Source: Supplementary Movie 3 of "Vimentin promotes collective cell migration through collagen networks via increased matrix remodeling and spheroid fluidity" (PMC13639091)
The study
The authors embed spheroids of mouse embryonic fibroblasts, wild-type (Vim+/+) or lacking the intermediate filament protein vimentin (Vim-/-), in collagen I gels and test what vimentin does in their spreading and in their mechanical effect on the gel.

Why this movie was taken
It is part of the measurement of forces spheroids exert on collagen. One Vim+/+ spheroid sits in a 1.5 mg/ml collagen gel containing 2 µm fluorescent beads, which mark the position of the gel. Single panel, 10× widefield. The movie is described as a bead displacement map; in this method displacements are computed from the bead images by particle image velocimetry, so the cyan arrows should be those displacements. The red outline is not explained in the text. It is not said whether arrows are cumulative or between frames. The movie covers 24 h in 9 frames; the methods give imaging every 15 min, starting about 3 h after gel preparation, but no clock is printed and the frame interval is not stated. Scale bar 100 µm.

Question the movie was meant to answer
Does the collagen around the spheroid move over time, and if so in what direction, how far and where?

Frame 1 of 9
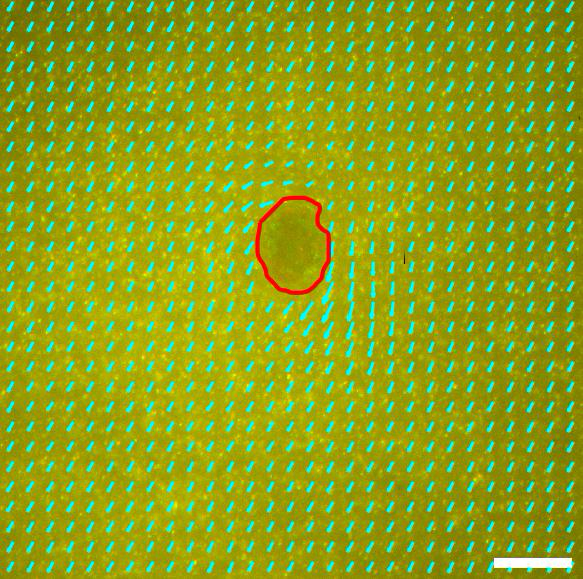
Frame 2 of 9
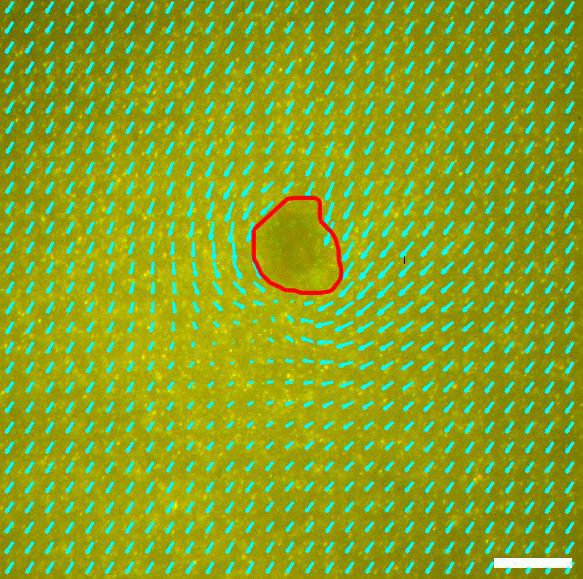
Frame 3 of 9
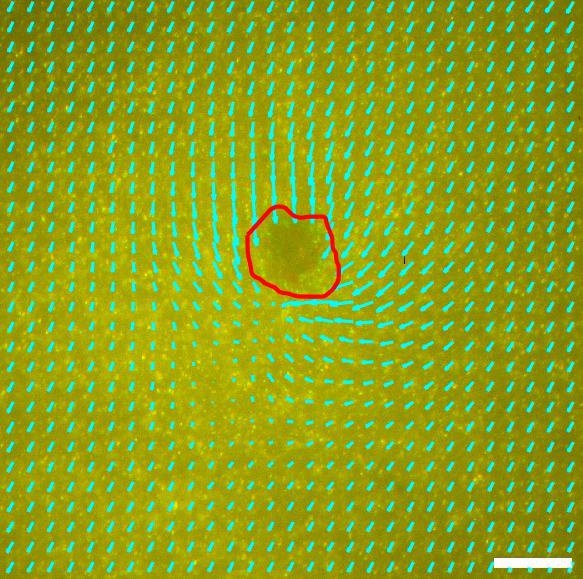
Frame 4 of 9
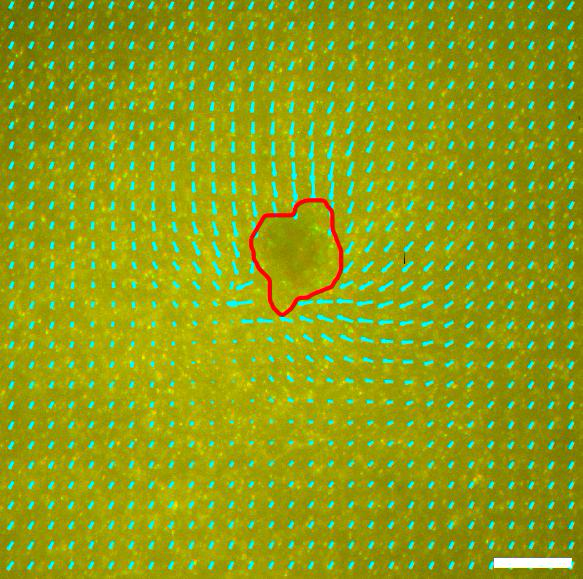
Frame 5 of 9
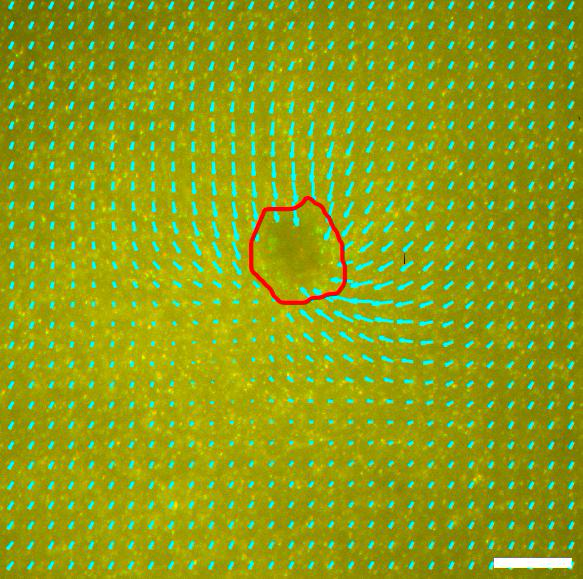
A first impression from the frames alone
Wild-type spheroid loads the gel in an early burst, then mostly holds it. Seen: by the bead estimates in the notes, near-rim collagen moves inward by about 1.8 and 1.6 µm in the first two intervals, then by only about 0.2-0.4 µm per interval. Inference: contraction quickly reaches balance with a stiffening gel, or the cells reach a set tension and hold it. Holding could be active or could come from permanent fibre rearrangement. The notes report that the companion Vim-/- movie lacks this burst, so vimentin may affect how fast load is built as well as its final level. This rests on one spheroid per genotype.

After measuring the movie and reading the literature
Early gel pull, then slower creep, one spheroid
In the one normal spheroid filmed, the surrounding collagen moved inward fastest in the first 2 of 8 frame gaps and then kept creeping, but the one vimentin-free spheroid made a similarly large pull in its last gap, so the timing cannot be assigned to vimentin.

What could not be tested comes first. Frame times are not stated, there is one bead movie per genotype, and there is no cell-free gel and no force release. Neither the cause of the slowing nor a vimentin effect on timing can be decided here.

Fibroblasts in fresh collagen attach, spread and pull fibres inward. I remeasured the beads, ignoring the drawn arrows. In 1 of 1 wild-type spheroid, collagen 45-80 um from the rim moves inward by 1.44 and 1.05 um in the first 2 of 8 intervals, then by 0.15-0.39 um (luminance). Synthetic frames with the real arrows and no motion gave near zero in 6 of 6 pairs in luminance, though green failed in one near-rim bin. The motion converges on the spheroid, with little dilation and steady sharpness.

'Then mostly holds' is too strong. Later intervals together supply about 40-47% of the motion. An estimate against the fixed reference image rises more steadily, but failed its own check. Lower image match in the early intervals would fit longer gaps there. Arrow lengths cannot settle it, because their scale appears to change between frames.

The vimentin-null comparison half stands. That one spheroid has no early burst, but in its last interval the gel moves inward by 1.17-1.82 um, with a stage jump that my controls did not simulate. Summed motions are similar, 4.5 and 3.8 um.

The paper plots a better test. Figure S5D shows averaged contractility hourly to 8 h: wild type climbs almost linearly, vimentin-null levels near 5 h. Vimentin thus affects loading, but the group that plateaus in that window is the null. Nothing is given after 8 h because the authors consider it inaccurate after cell breakout. Figure S7A shows a larger 24 h difference than these two movies. Main Figure 3 could not be opened.

The nearest paper opened, PMC2764386, reports fast force in the first 6 h then a plateau, with falling fibre displacement, for dispersed fibroblasts at the same collagen concentration. What is left as new is one spheroid with a similar slowing. Tumour spheroids mostly keep rising (PMC7192581) or accelerate (PMC4896628).

Best reading: ordinary early loading, then slower contraction (about 55%). Uneven frame spacing and an early transient remain live rivals. That vimentin sets when load is delivered, rather than how much, is barely supported (0.05) and needs many spheroids at the original 15 min sampling.

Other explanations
1. Uneven frame spacing, so that bursts are longer gaps: about 20%, untestable. For: no clock; lower far-field match early in movie 3; the Vim-/- 8->9 step comes with a 1.3 um drift jump. Against: far-field match in Vim-/- 8->9 (0.80) is like its other intervals (0.80-0.84).
2. Transient event, focus change or settling near the start: about 17%; no cell-free control. For: frame 1 arrows, drift removed, point outward from the reference (-4.2, -2.8 px drawn), so some early inward motion may be a return; the direct estimate is -0.6 +/- 1.0 um, not different from zero, from a measure that failed its test. Against: convergence continues in 2->3 with little dilation and steady sharpness.
3. Vimentin sets an early burst then hold: about 5%. For: averaged contractility rises faster in Vim+/+ and VimRes than Vim-/-. Against: one spheroid each; the Vim-/- spheroid makes a similar step late; in the averages Vim-/- plateaus and Vim+/+ keeps rising.
4. Pure overlay, tracking or compression artefact: about 3%. Against: 6 of 6 zero-motion pairs near zero in L. For: the G near-rim bin did fail in one pair.

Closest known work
Nearest: PMC2764386 (opened): ocular fibroblasts dispersed in 1.5 mg/ml collagen; force rises fast in the first 6 h then plateaus, and fibre displacement is greater in hours 1-2 than 6-8. Same time course; differs in dispersed cells and no vimentin change in the passages read. Left as new: only that 1 Vim+/+ mouse fibroblast spheroid shows a similar slowing.
PMC13639091 (opened): the source; averaged ramp to 8 h and genotype difference, no early Vim+/+ plateau.
PMC7192581 (opened): method paper; tumour spheroid contractility mostly rises monotonically; A172 spheroids rest 2 h after a fast initial increase.
PMC4896628 (opened): CT26 spheroids contract from seeding with speed rising to about 30 h; opposite profile.
PMC11069407 (opened): early gel contraction before migration, from surface tension, cell-matrix pull and poroelasticity.
PMC11078555 (opened): displacement time courses in breast spheroids.
PMC11240817 (abstract only): vimentin knockout had little effect on corneal fibroblast traction.

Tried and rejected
Arrow lengths as a measure: drawing scale appears to change between frames 3 and 4. Red-to-green displacement as cumulative measure: noisy near the rim and its synthetic test returned the same answer whatever was injected; values reported only because they go against the reading. Direct frame 1 to frame i registration: unreliable at late frames in movie 3, so intervals were summed. Focus, zoom or overlay artefact as the whole cause: made unlikely by checks. First tracking script gave no output, rerun as a check.

